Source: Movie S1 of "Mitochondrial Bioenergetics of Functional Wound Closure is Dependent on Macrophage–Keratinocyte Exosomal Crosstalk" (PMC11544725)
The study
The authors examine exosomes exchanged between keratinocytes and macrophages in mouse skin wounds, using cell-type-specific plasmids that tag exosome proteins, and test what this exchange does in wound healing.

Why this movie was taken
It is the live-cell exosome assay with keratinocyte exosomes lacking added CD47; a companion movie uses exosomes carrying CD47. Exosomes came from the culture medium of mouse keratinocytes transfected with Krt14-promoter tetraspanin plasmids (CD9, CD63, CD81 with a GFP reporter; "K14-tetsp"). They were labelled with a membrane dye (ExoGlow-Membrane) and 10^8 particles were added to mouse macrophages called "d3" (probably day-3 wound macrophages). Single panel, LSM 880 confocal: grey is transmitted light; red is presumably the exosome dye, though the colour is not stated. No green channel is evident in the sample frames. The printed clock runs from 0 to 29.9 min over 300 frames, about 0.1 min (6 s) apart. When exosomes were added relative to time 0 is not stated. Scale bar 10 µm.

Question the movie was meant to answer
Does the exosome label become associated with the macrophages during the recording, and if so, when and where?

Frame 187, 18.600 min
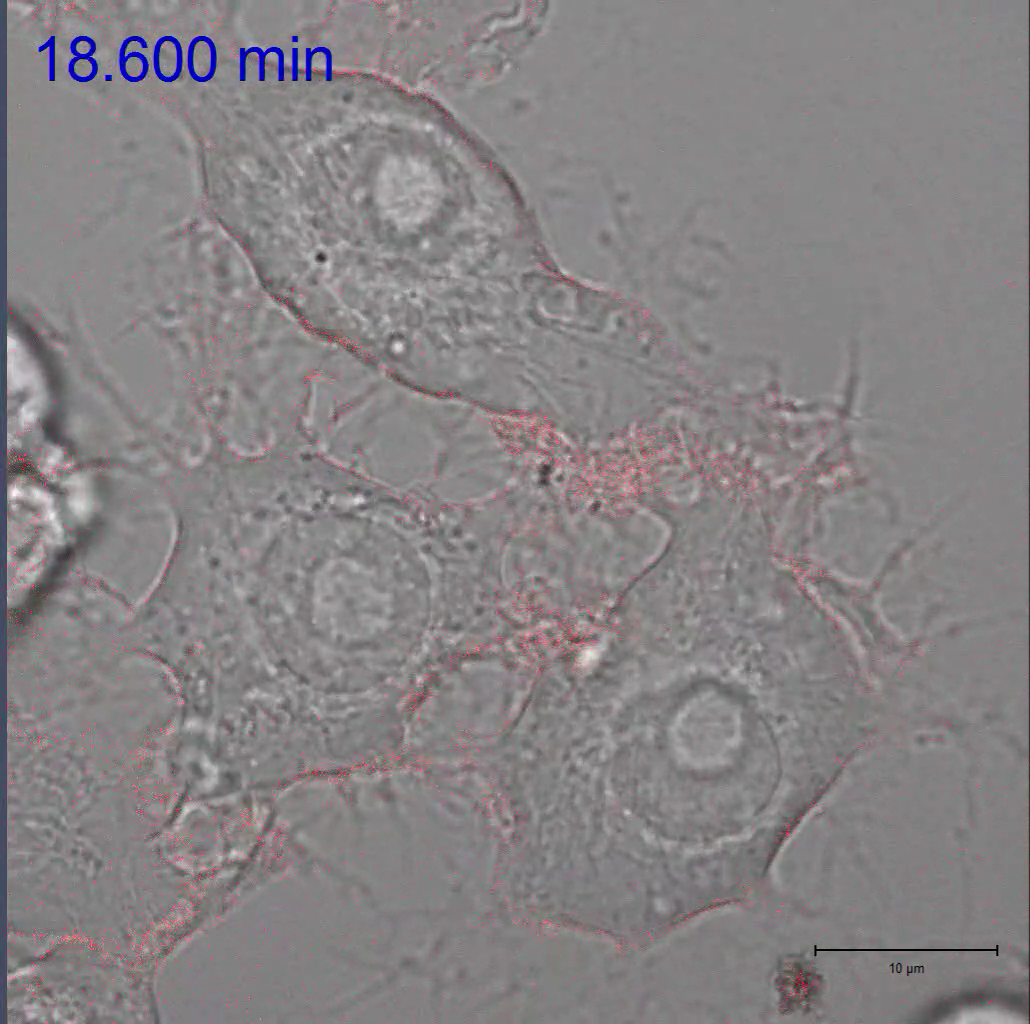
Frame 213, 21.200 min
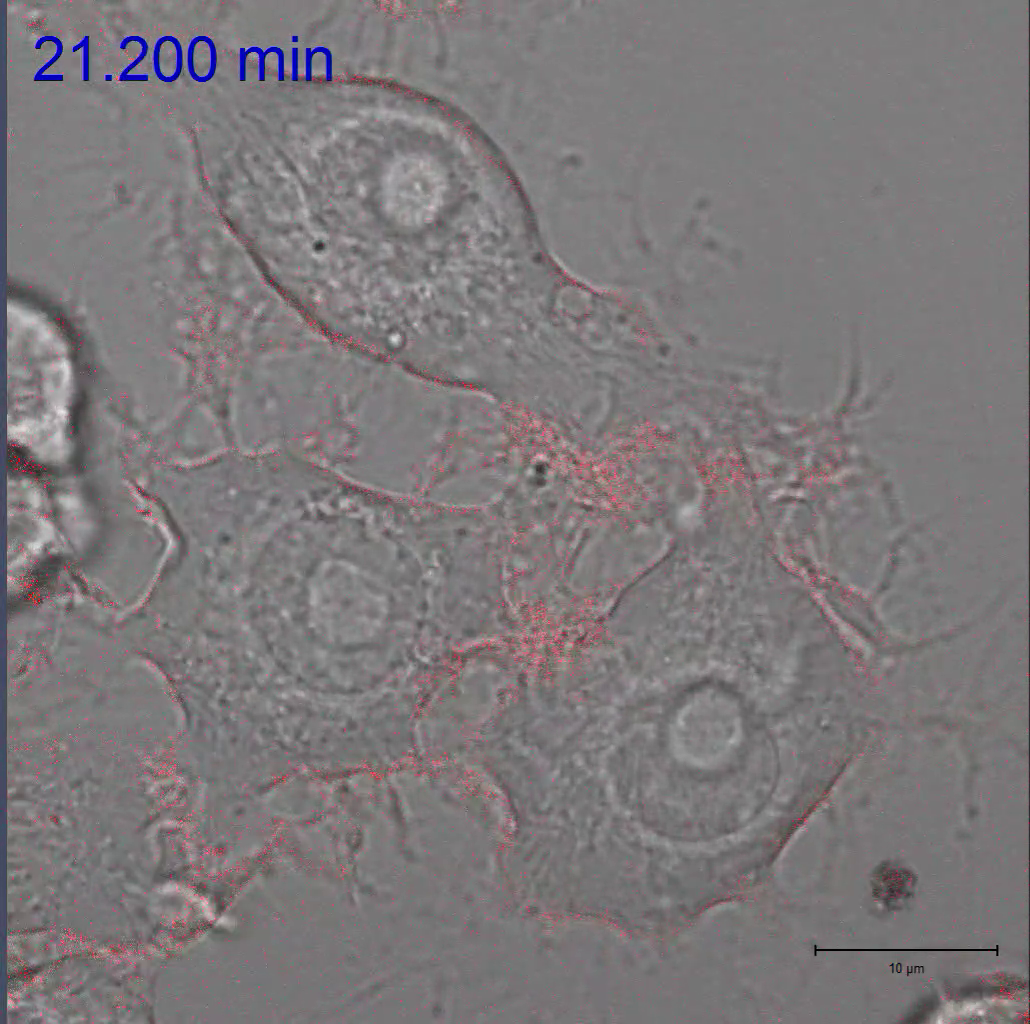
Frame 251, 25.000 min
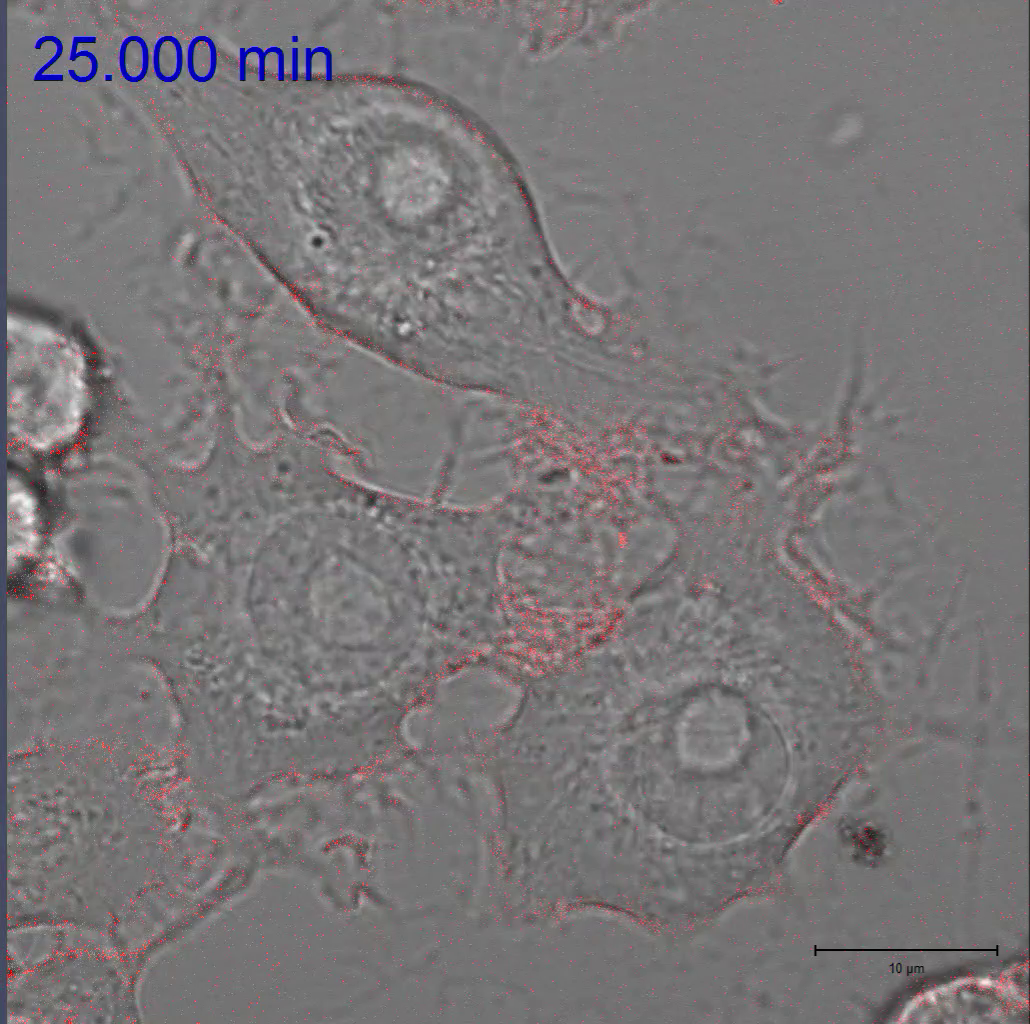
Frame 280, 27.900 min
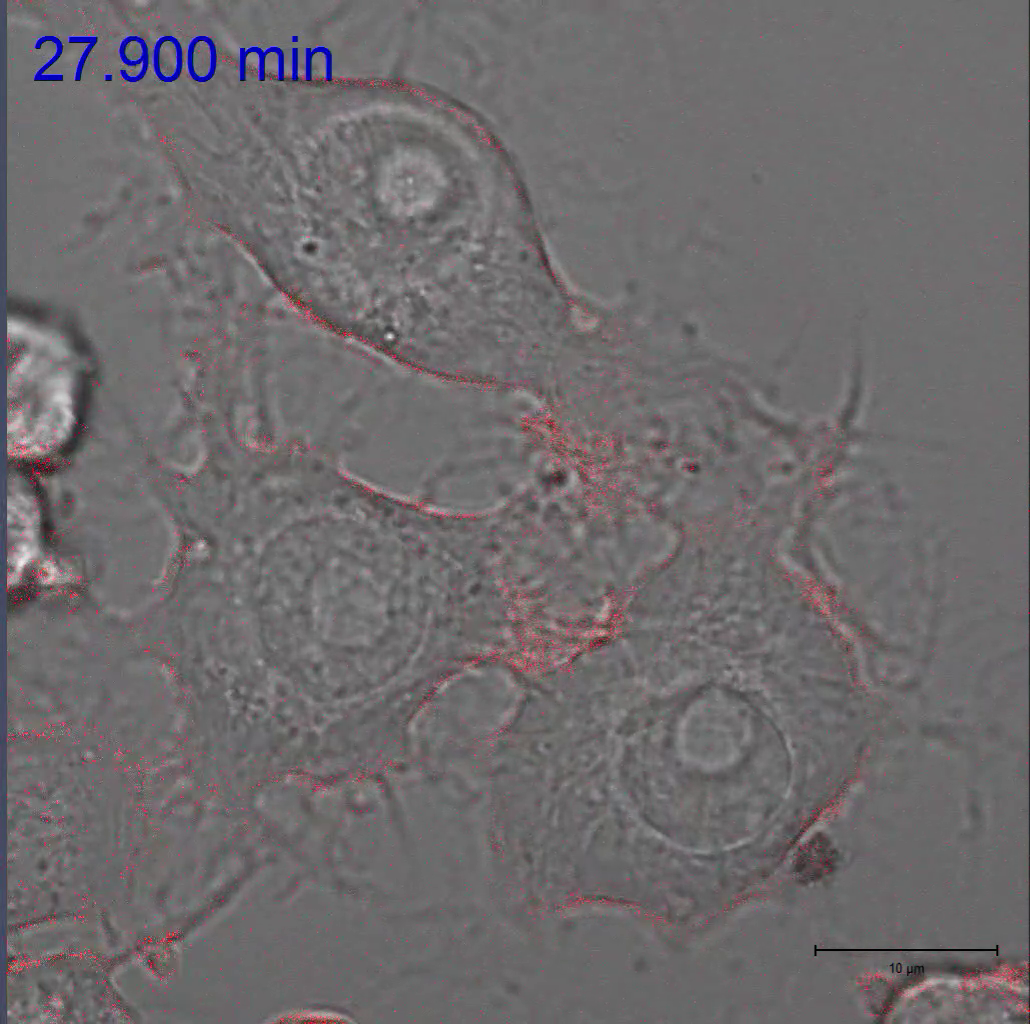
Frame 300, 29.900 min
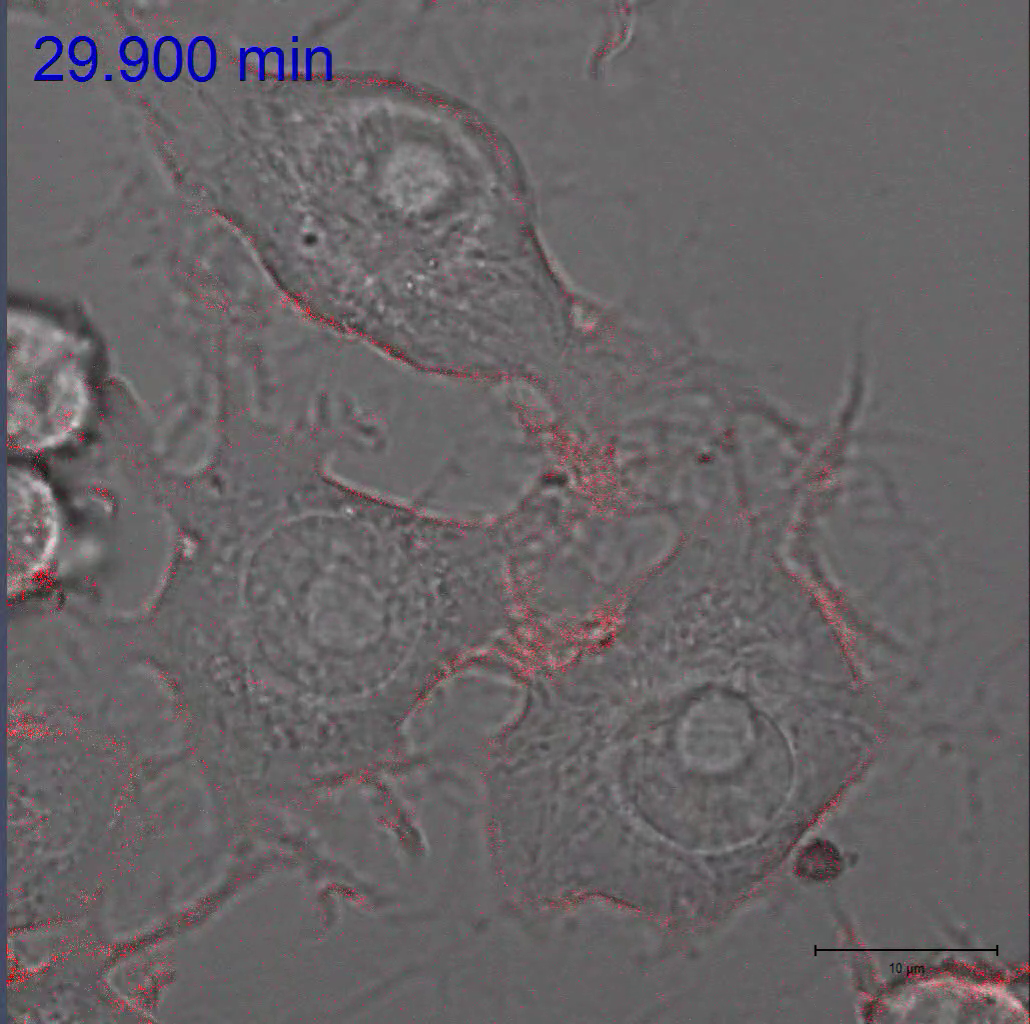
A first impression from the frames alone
Rod-like particles drift through the late field and only one is intensely dye-positive. Seen: rod-shaped bodies recur in the open fluid from about 22 min to the end, mostly without label, whereas one about 2.5 µm long is far brighter than any cell-associated dye between about 22 and 24 min. No similar rods are obvious in the early sampled frames. Known: wound-derived cultures can carry bacteria, and membrane dyes stain bacteria or form particles of their own. Inference: if the rods are bacteria, microbial products could drive macrophage ruffling and change the uptake state. The labelled and unlabelled mix is odd for free dye bathing all rods equally, and could reflect damaged versus intact bacteria, a dye crystal, or debris that came in with the labelled preparation.

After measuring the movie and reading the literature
Two drifting rods of like size, one dye-bright
Two bacterium-sized rods drift through one macrophage exosome-uptake movie, and one is saturated with the exosome dye while the other stays blank; the simplest but untested reading is stray bacteria.

No test of identity is available: no Gram stain, sequence, growth, dye-only control or z-stack. What is seen is one dye-bright rod and one blank rod in one of two movies.

They are of bacterial size. The blank rod is 2.2-2.9 µm long in six sharp frames and bent or constricted in its middle. The labelled rod measures 1.8 and 2.25 µm in grey, and about 2.0-2.8 µm as a blurred, clipped red body. The two are similar, not shown equal. Rod-like bodies are already over the cells near frame 192, come into open fluid at 217-218 and lie side by side at 221-222, so the first reader's start is about three minutes late. Later rods may be the same ones returning.

The labelled rod is at least 2.5 times brighter than the densest cell region, but it blinks with depth: red in 16 of 25 frames, weak or blank in nine. That made focus the first rival. Because the overlay darkens green but hardly blue, focus state was matched in blue. With dark contrast the labelled rod is red in 9 of 9 frames and the blank rod in 0 of 8. The closest dark matches reuse two blank frames, and bright contrast does not discriminate, so this is good rather than perfect evidence. Both move by diffusion, a little slower than a free rod in water, and neither swims.

Stray bacteria are the simplest reading, about 65%. Dyes that stain few bacteria and separate dead from viable ones are known (PMC10782969), so membrane damage could explain the pair, but this was not tested. One rod may instead have been dyed with the exosome preparation, though a 10,000 g spin comes first. A dye aggregate is possible: irregular dye-positive granules occur in the same movie and such aggregates are known at vesicle size.

The idea that microbial products drive ruffling is unsupported. Ruffles precede the first rods found and occur in the companion, where none was found; unseen bacteria or soluble products remain untested. The detector misses some visible rods, so absence there is weak.

The rod adds only about 2-3% of red in its bright frames, and Supplementary Figure S5D marks no such event. The paper's searched text, Figure 4 and both supplements do not mention rods. What remains is one incidental case of a known kind: a caution that dye brightness alone does not identify exosomes.

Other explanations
1) One rod was dyed with the exosome preparation and the other came from the culture (about 20% overall, a version of the bacterial reading): explains the contrast directly; against, 10,000 g spin and the two bodies travelling near each other. 2) The bright body is a dye crystal or dye-protein aggregate (about 17%): for, such particles are known for PKH26 (PMC12087298), irregular dye-positive granules are present, and its grey length may be shorter; against, clean rod in transmitted light at 225 and 243. 3) Debris, fibre or filopodial fragments (about 13%): for, cells carry many fine processes; against, constant rod form through tumbling. 4) Focus artefact (under 5%): against, 9 of 9 versus 0 of 8 dark frames; contrast is only a proxy for depth. 5) Splice or overlay fault (under 2%): body moves continuously and is visible in grey. 6) Magnetic beads: unlikely, since beads are spheres.

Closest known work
Nearest: PMC10782969 (passages opened): most tested far-red dyes stain only a few E. coli, and dyes separate viable from dead cells. Same: few bright, others blank. Differs: known cultures, other dyes. Left as new: one incidental example in an exosome-uptake movie. PMC12087298 (passages opened): non-specific PKH26 particles; EV-sized, no rods. PMC5699187 (passages opened): protein and lipoprotein contaminants confound dye uptake. PMC13145352 (passages opened): dyes label prokaryotic and eukaryotic vesicles unequally; vesicles, not whole cells. PMC4207559 (abstract only): mycoplasma contamination of cultures.

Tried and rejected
Defocus as the whole explanation: rejected by the dark-contrast test, 9 of 9 against 0 of 8, after finding green contaminated by the overlay. Bright-contrast comparison: uninformative. Swimming: rejected, steps diffusive. Automatic grey lengths: unstable, not used to claim equal size. Rod distorting the uptake curve: in bright frames the box holding it carries 5-7% of red against about 3-4% before, so 2-3% of total. Rods as cause of ruffling: timing does not support it. First whole-field detector gave no output, replaced by a check, which finds the visible rods but misses several visible ones and also hits ruffle edges; companion absence is therefore weak. A check stopped on an overlap at frame 219 and was completed in a check.

